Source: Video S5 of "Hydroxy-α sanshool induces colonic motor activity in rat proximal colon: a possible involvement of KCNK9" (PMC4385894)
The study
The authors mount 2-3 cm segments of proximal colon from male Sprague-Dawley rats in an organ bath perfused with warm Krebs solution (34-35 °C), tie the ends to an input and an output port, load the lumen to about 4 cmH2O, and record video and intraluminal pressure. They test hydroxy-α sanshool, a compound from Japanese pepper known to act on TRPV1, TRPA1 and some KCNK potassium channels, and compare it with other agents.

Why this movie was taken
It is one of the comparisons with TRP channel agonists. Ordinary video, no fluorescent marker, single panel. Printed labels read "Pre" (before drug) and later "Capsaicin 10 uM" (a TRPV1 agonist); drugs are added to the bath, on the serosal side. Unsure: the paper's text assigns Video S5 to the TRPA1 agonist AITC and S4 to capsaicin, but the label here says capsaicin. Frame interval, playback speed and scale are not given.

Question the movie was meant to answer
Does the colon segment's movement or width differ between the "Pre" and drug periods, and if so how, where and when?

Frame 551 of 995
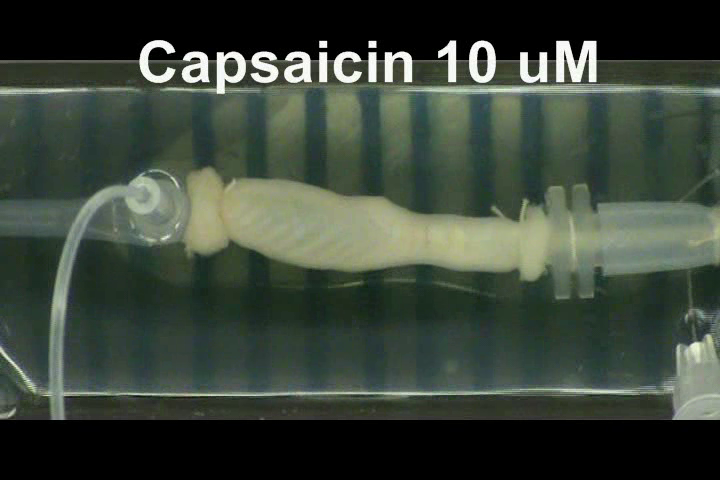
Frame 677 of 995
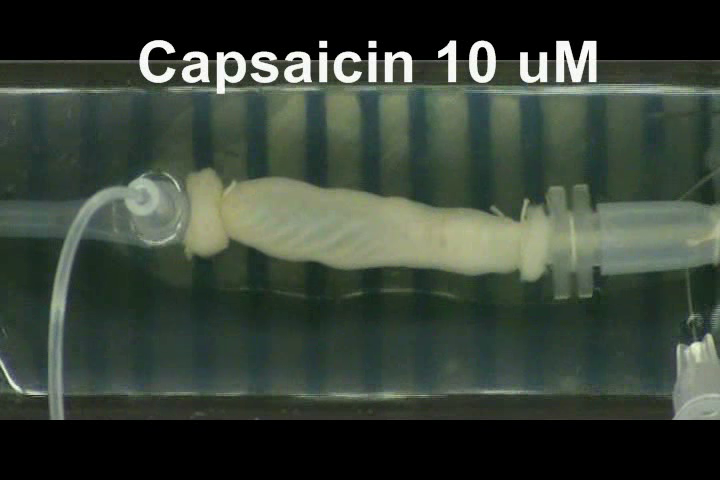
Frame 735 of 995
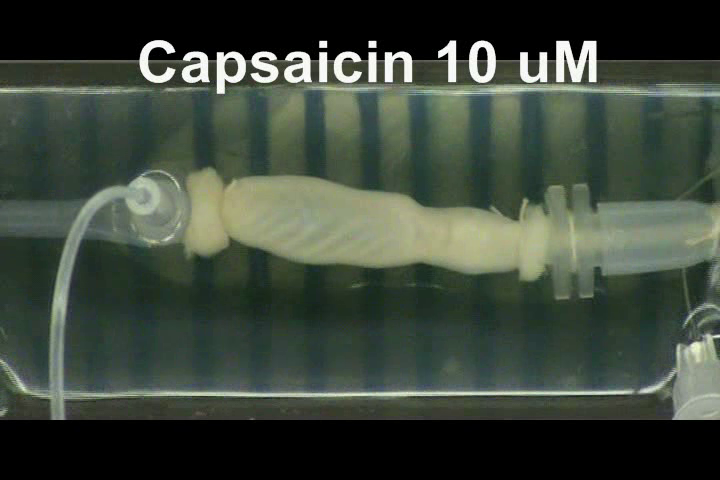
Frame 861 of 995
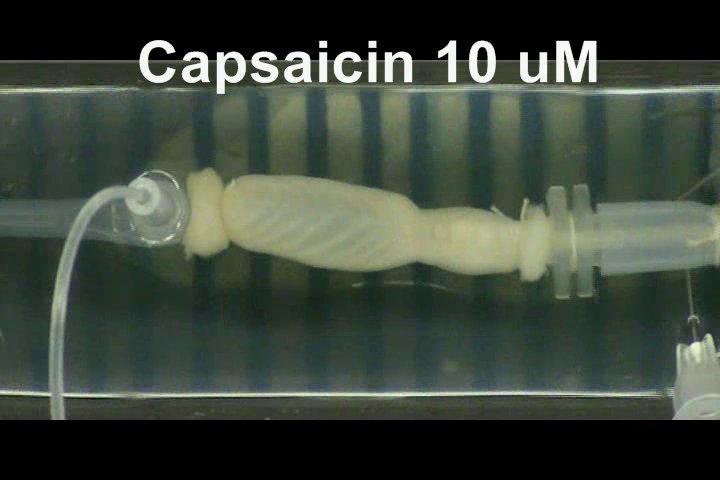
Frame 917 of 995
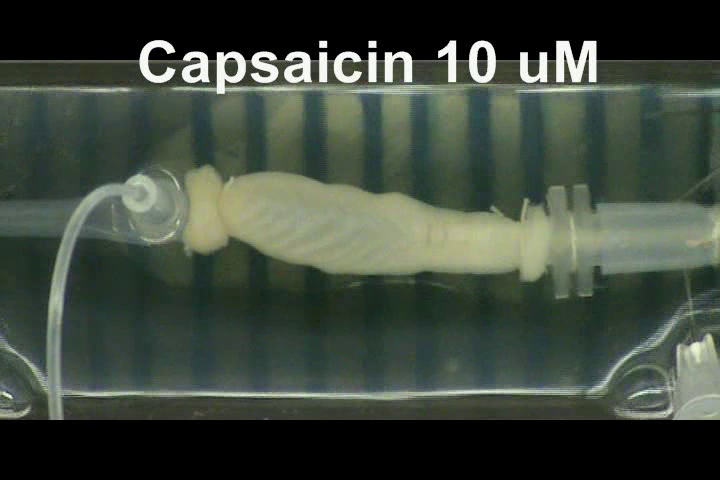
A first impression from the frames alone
Large travelling waves stop while shallow muscle ripples continue. Seen: two waves began at the tubing end, with matching stages about 285 frames apart (compare frames 11 and 295). No third wave formed in about 745 frames after the second neck, yet ripples recurred about every 40 frames. Established: in rat colon, nerve block abolishes long-distance contractions while rhythmic proximal contractions remain [PMC3618275]. Inference: the drug period leaves muscle and pacemaker working but fails to recruit the enteric programme for large waves, perhaps through CGRP or nitric oxide released after TRPV1 activation. Caution: another movie of the study shows a pause after an emptying wave without drug.

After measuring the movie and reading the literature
Colon waves stop after capsaicin; ripples remain
In one rat colon segment given capsaicin, one last strong squeeze passed along and then no full-length wave was seen for the rest of the clip while small ripples remained; the paper's own pressure trace already shows such a halt, and the clip alone cannot tell it from a normal rest after a strong squeeze.

The deciding tests are missing: there is one capsaicin movie, no vehicle or blocker movie, and the clip ends under two wave cycles after the last wave. What follows is about one segment.

Before the drug, slow ring contractions travel from the thin-tube end to the other end. A width map shows one neck crossing between about frames 77 and 231, the tail of another at frame 1, and a repeat of about 275 frames. The next neck was already narrowing the left end at frame 221, before the pipette at about frame 239, so capsaicin did not start it. It did run deeper (42 against 48 px) and faster, and left a long narrowed stretch until about frame 600.

From about frame 460 no full-length wave follows; slow width swing falls from about 0.5 of width to 0.07-0.14, and the same measure finds visible waves in other movies. Ripples recur every 40.7 frames. The first reader was right in outline, with three corrections. The wave-free stretch is 535 frames, not 745. A local neck travels in the right half at frames 847-889, as narrow as the Pre neck there. And the ripples, clear afterwards (0.46 of variance), are barely detectable before the drug (0.13), so 'continue' is only weakly supported.

Does this show failed recruitment of the enteric wave programme? The clip cannot say. In 2 of 5 other movies opened, waves pause while ripples run without capsaicin: S3 under HAS for 15.6 ripple cycles before a new wave, and S6 before its drug. The 13 cycles seen here are not exceptional. PMC3618275 reports that stronger ripples always follow long contractions in rat colon. A rest after a big squeeze explains this clip.

A longer drug effect is favoured by the paper's Fig. 3A: regular pressure waves, a single tall peak after capsaicin, then about 20 min without regular waves. The text says only that capsaicin gave a single peak. Vehicle barely changed peak frequency in Fig. 2B, though that is the vehicle for HAS. Against it, regular waves do not return after washout, so run-down or lasting desensitisation stays open. That movie and chart show the same kind of event is inference.

CGRP and nitric oxide are plausible, since a review (PMC8787053) cites them for guinea-pig peristalsis, but nothing here tests them. The halt is already plotted in the source; only ripples and a local neck during it are left over, and they look ordinary. Low interest. A side finding: files S4-S6 do not match their legends.

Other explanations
(a) Ordinary rest after a strong contraction. For: S3 15.6 ripple cycles then resumption; S6 pauses undrugged; minutes between HAS or HBS peaks in Figs 7-8; PMC3618275: ripples of relatively high amplitude always follow a long contraction. Against: about 20 min without regular waves in Fig. 3A. About 50% for the clip alone; about 15% for the whole Fig. 3A record. (b) Run-down or spontaneous stop, about 15%. For: no return after washout in Fig. 3A, S6 nearly waveless before drug. Against: timing just after the drug in both movie and chart. (c) Vehicle or pipetting, about 7%. Against: in Fig. 2B vehicle leaves peak frequency at roughly 80-100% of before (read by eye, vehicle for HAS), and waves went on after pipetting in S3. For: no vehicle record for capsaicin. (d) Direct action of 10 uM capsaicin on muscle rather than on nerves, about 15%. Against a gross block: ripples and a local neck persist. (e) Measurement artefact, under 3%: positive controls found. These are not exclusive and do not sum to one.

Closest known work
Nearest: PMC4385894 itself (opened), Fig. 3A: same drug, dose and tissue, single peak then no regular waves, in pressure. Left over: the width map, in which ripples and one local neck are visible during the halt. PMC3618275 (opened): rat colon; nerve block abolishes long-distance contractions while proximal rhythmic contractions mostly remain; ripples 6-12/min; stronger ripples always follow a long contraction. Same split of patterns, no capsaicin; it makes the leftover ordinary. PMC8787053 (review, opened): CGRP released by capsaicin relaxes gut muscle; it cites Bartho and Holzer 1995 on inhibition of guinea-pig peristalsis by capsaicin through CGRP and nitric oxide (not opened). PMC7351811 (passages): TRPV1 agonist palvanil inhibits evoked mouse colon contractions; strips, no travelling waves.

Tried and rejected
Absolute timing: S5 has no time base; the S1 cursor's 0.41 s per frame would make S5 ripples about 3.6/min, below the published range, so playback speeds probably differ; ripple cycles were used as the clock. That mapping assumes similar ripple rates between segments. Ripples before the drug: tested by sinusoid fit and only weakly present. That capsaicin started the second wave: rejected, narrowing preceded the pipette. The wave-free scan is a spatial median: it called most of S6 wave-free although partial contractions are visible under AITC, and flagged a short run in Pre of S3 (94-244) where a neck is visible, so only long runs checked in the kymograph were used. S4 not scored (cut near frame 498). Eight searches found no paper, other than the source, on capsaicin and travelling waves in isolated rat colon.

